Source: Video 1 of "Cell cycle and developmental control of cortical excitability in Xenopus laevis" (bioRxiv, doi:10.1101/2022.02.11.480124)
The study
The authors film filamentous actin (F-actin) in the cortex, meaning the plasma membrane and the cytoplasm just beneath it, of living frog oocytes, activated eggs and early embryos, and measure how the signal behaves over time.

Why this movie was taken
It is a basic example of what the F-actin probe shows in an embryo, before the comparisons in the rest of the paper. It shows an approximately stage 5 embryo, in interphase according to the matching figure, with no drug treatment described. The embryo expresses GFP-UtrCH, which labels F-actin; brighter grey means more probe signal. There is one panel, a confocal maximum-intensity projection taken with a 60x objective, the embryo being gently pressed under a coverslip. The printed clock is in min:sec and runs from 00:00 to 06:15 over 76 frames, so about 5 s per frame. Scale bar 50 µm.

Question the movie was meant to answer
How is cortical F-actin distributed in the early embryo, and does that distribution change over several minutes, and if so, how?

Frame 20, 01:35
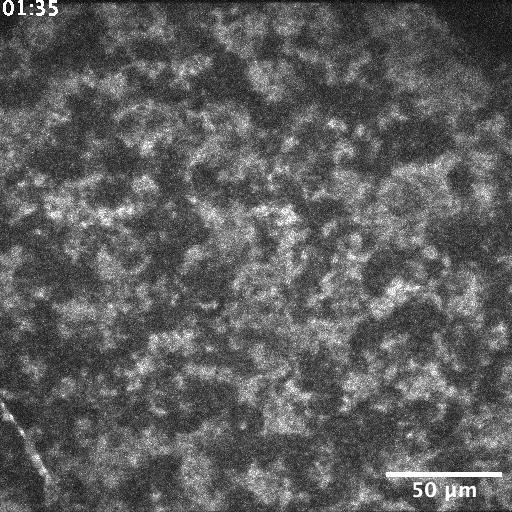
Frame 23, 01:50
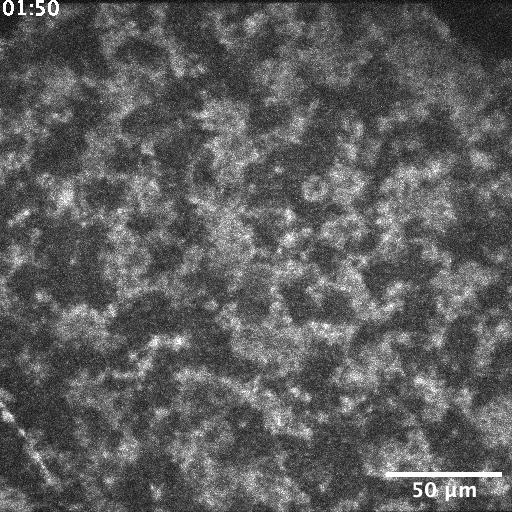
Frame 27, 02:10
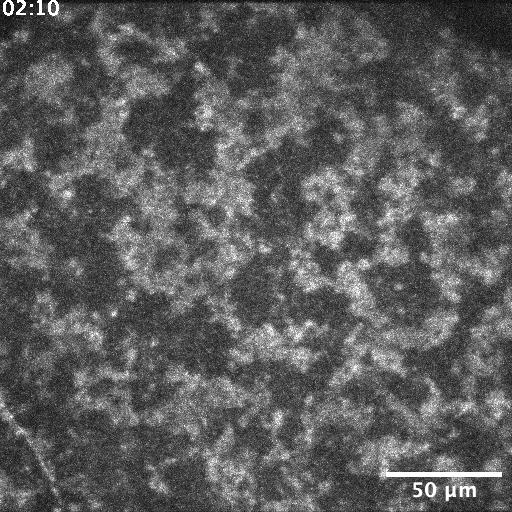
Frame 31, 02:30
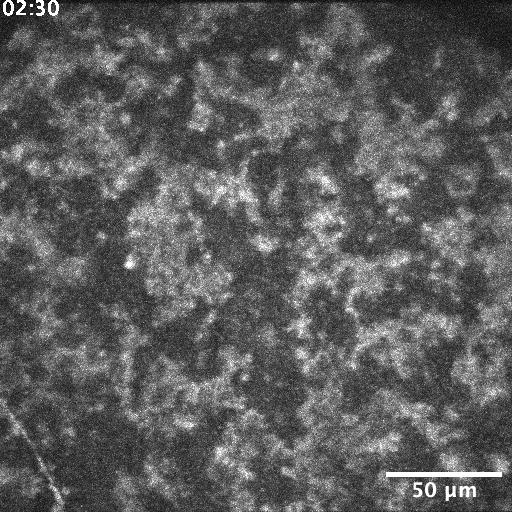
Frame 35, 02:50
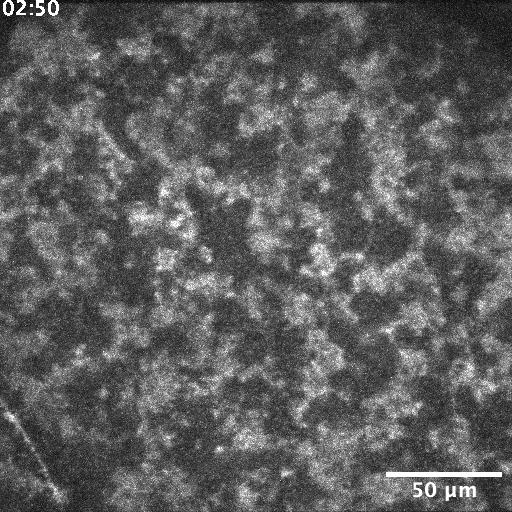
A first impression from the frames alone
Neighbouring cortical domains alternate in antiphase for about two cycles, like a standing pattern. The middle site is F-actin-rich near 01:20, 03:20 and 05:20 and poor near 02:10, 04:20 and 06:15. The left site does the reverse: a broad domain at 02:15-02:30 and again at 04:25-04:40, with a wide gap near 03:20 and again at 05:20-05:30. The column site to the right is rich near 02:15, 04:20 and 06:15, so both flanks oppose the middle. The notes say neighbours run out of step, but do not report this sustained alternation. Inference: with fronts of about 0.3 µm/s and a period of about 115 s, a simple travelling train would repeat about every 35 µm, so sites that far apart should be roughly in phase rather than opposed. The alternation may come from colliding waves, from coupling between oscillating domains, or from competition for a shared pool of actin or its activators. Three sites chosen by eye could also look paired by chance.

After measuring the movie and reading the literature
Three actin patches alternate; no field-wide standing wave
In one frog embryo, one row of three actin patches brightens roughly out of step for about three cycles, but many other places in the same disordered wave field contain similar rows, and the field as a whole is not a standing wave.

Limits first. This is one row of three patches in one movie of one embryo, about three cycles long. No wave front or phase defect was tracked, nothing was perturbed, and the one drift measurement failed. So cause is not shown.

What is seen: the two flanks brighten together (r = +0.87) and the middle opposes them (-0.47 and -0.70, frames 18-76), but in frames 1-17 the middle and right patches were uncorrelated (+0.06). With the field mean removed, both pairs are negative in 5 of 5 overlapping windows. Phase offsets are 127° and 156°, over 41 and 29 µm.

Is the row special? The same three-site template meets a both-flanks-opposed criterion at 9.6% of 1346 positions, in 24 patches; only 1.9% are as strong as this row. Triplets of sites over 70 µm apart meet it in 5.7% of 94089 cases. So a careful eye would find such a row, and this is a strong one, but nearby sites do oppose 1.4- to 1.7-fold more often than distant ones. At 25-30 µm, the middle-right spacing, 29% of pairs are opposed and 19% in phase; at 35-41 µm, 27% and 22%. That excess counts against pure chance. It fits the half-wavelength of ordinary waves, and coupling could also give it; this movie cannot decide.

A single-phase standing pattern over the whole field is rejected: the index is 0.08 against 1.0 in four of four synthetic standing fields. A small standing patch is not excluded. The local index, 0.24, sits within a broad 0.03-0.57 range for travelling controls, and amplitude dips flank the patches. Against it, phase ramps from the middle to the right, and one clear front leaves the middle in one of three cycles.

Phase memory fades slowly. Pairs opposed in the first cycle average -0.76, then -0.39 and -0.25; 47% are still opposed in cycle three, against a base of 36%. In Movie 8, two drug-treated embryos, memory persists across 5-min windows and across 15 min is at base in one embryo and slightly above base in the other.

The source paper's Fig. 1A' shows chevrons with places out of step, but its searched text does not discuss neighbour phase. The nearest opened paper, PMC9206115, already describes waves chaotic in space but periodic in time, with line defects between opposed trains. What is left is a weak opposition at about 20-35 µm in this embryo. The best account, at about 75%, is a selected example of ordinary disordered travelling waves.

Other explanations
Field-wide single-phase standing pattern: rejected, about 2% (index 0.08 against 1.0).
Local quasi-standing patch or line defect where wave fragments meet: about 15%. For: ROI index 0.24 (75th-95th percentile of regions 0.19-0.26), a flat phase plateau at L, amplitude dips with phase jumps near x=203, 245, 311. Against: the M-R phase ramp and an intermediate domain between L and M. The ROI test cannot decide: synthetic travelling fields gave 0.03-0.57 in the same box, and the field index would miss small standing patches that differ in phase.
Coupling or competition for a shared pool: about 7%. For: the excess opposition at 20-35 µm, and triplets above 60 Fourier surrogates (8.2% against 3.4%, 5-95% 2.5-4.3%; horizontal 10.1% against 4.4%). Roughly half of that excess is also seen among distant sites (5.7%), where local coupling should not act; the rest is unexplained. No perturbation in this movie tests mechanism.
Drift, focus or bleaching: about 1-2%. Bleaching is smooth and removed; a field-wide brightness or focus change would not oppose neighbours; drift was not successfully measured.
The in-phase premise: field correlation is -0.075 at 20-25 µm and about -0.01 at 35-45 µm, with no positive return, so no coherent 35 µm train exists to predict in-phase beating.

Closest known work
Nearest: PMC9206115 (passages opened). Frog oocytes expressing Ect2 and RGA-3/4: spiral turbulence, chaotic in space yet remarkably periodic in time, with phase defects in the model and line defects between antiparallel wave trains in model and experiment. Same kind of disorder; differs in cell type and expression, and no defects were tracked here.
PMC8484676 (passages opened): model matched to wild-type frog embryo waves; frog waves are irregular, in a regime where wave domains cannot develop; out-of-phase oscillations turning into travelling waves are called well known. It calls the frog temporal autocorrelation non-periodic, whereas it is periodic here.
PMC5904302 (passages opened): review treating cortical waves as weakly coupled oscillators.
PMC9177070 (search result only): travelling and standing Min waves.
Left as new: only the measured phase-distance relation in this one embryo, a weak opposition at about 20-35 µm.

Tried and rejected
Not run: defect tracking, front counting, and triplet counts in other movies.
Fourier surrogates (60) gave fewer triplets than the movie; I argued that they lose each site's phase stability, which is inference. Circular time shifts gave 1.9%, but rolling breaks the traces. Template rotation: both-opposed 4.7-12.1% by angle, highest at 45°, an anisotropy left unexplained.
Synthetic controls: triplet rates were 14-20% for disordered travelling and 22-36% for standing fields, against 6.6% for the movie under the same measure. The movie matches neither, so triplet counts do not identify the wave type, and only the field index separated the two.
Movie 8 memory, pairs 25-42 µm with r<-0.47 still so in the next window: 5 min, 33% against base 21% (left) and 34% against 24% (right); 15 min, 13.9% against 14.0% (left), but 12.4% against 9.3% (right), so memory is gone in 1 of 2 embryos and slightly above base in the other; only two 15-min windows each.
Border registration failed. A check crashed at the main-movie step; a check replaced its synthetic and memory tests.

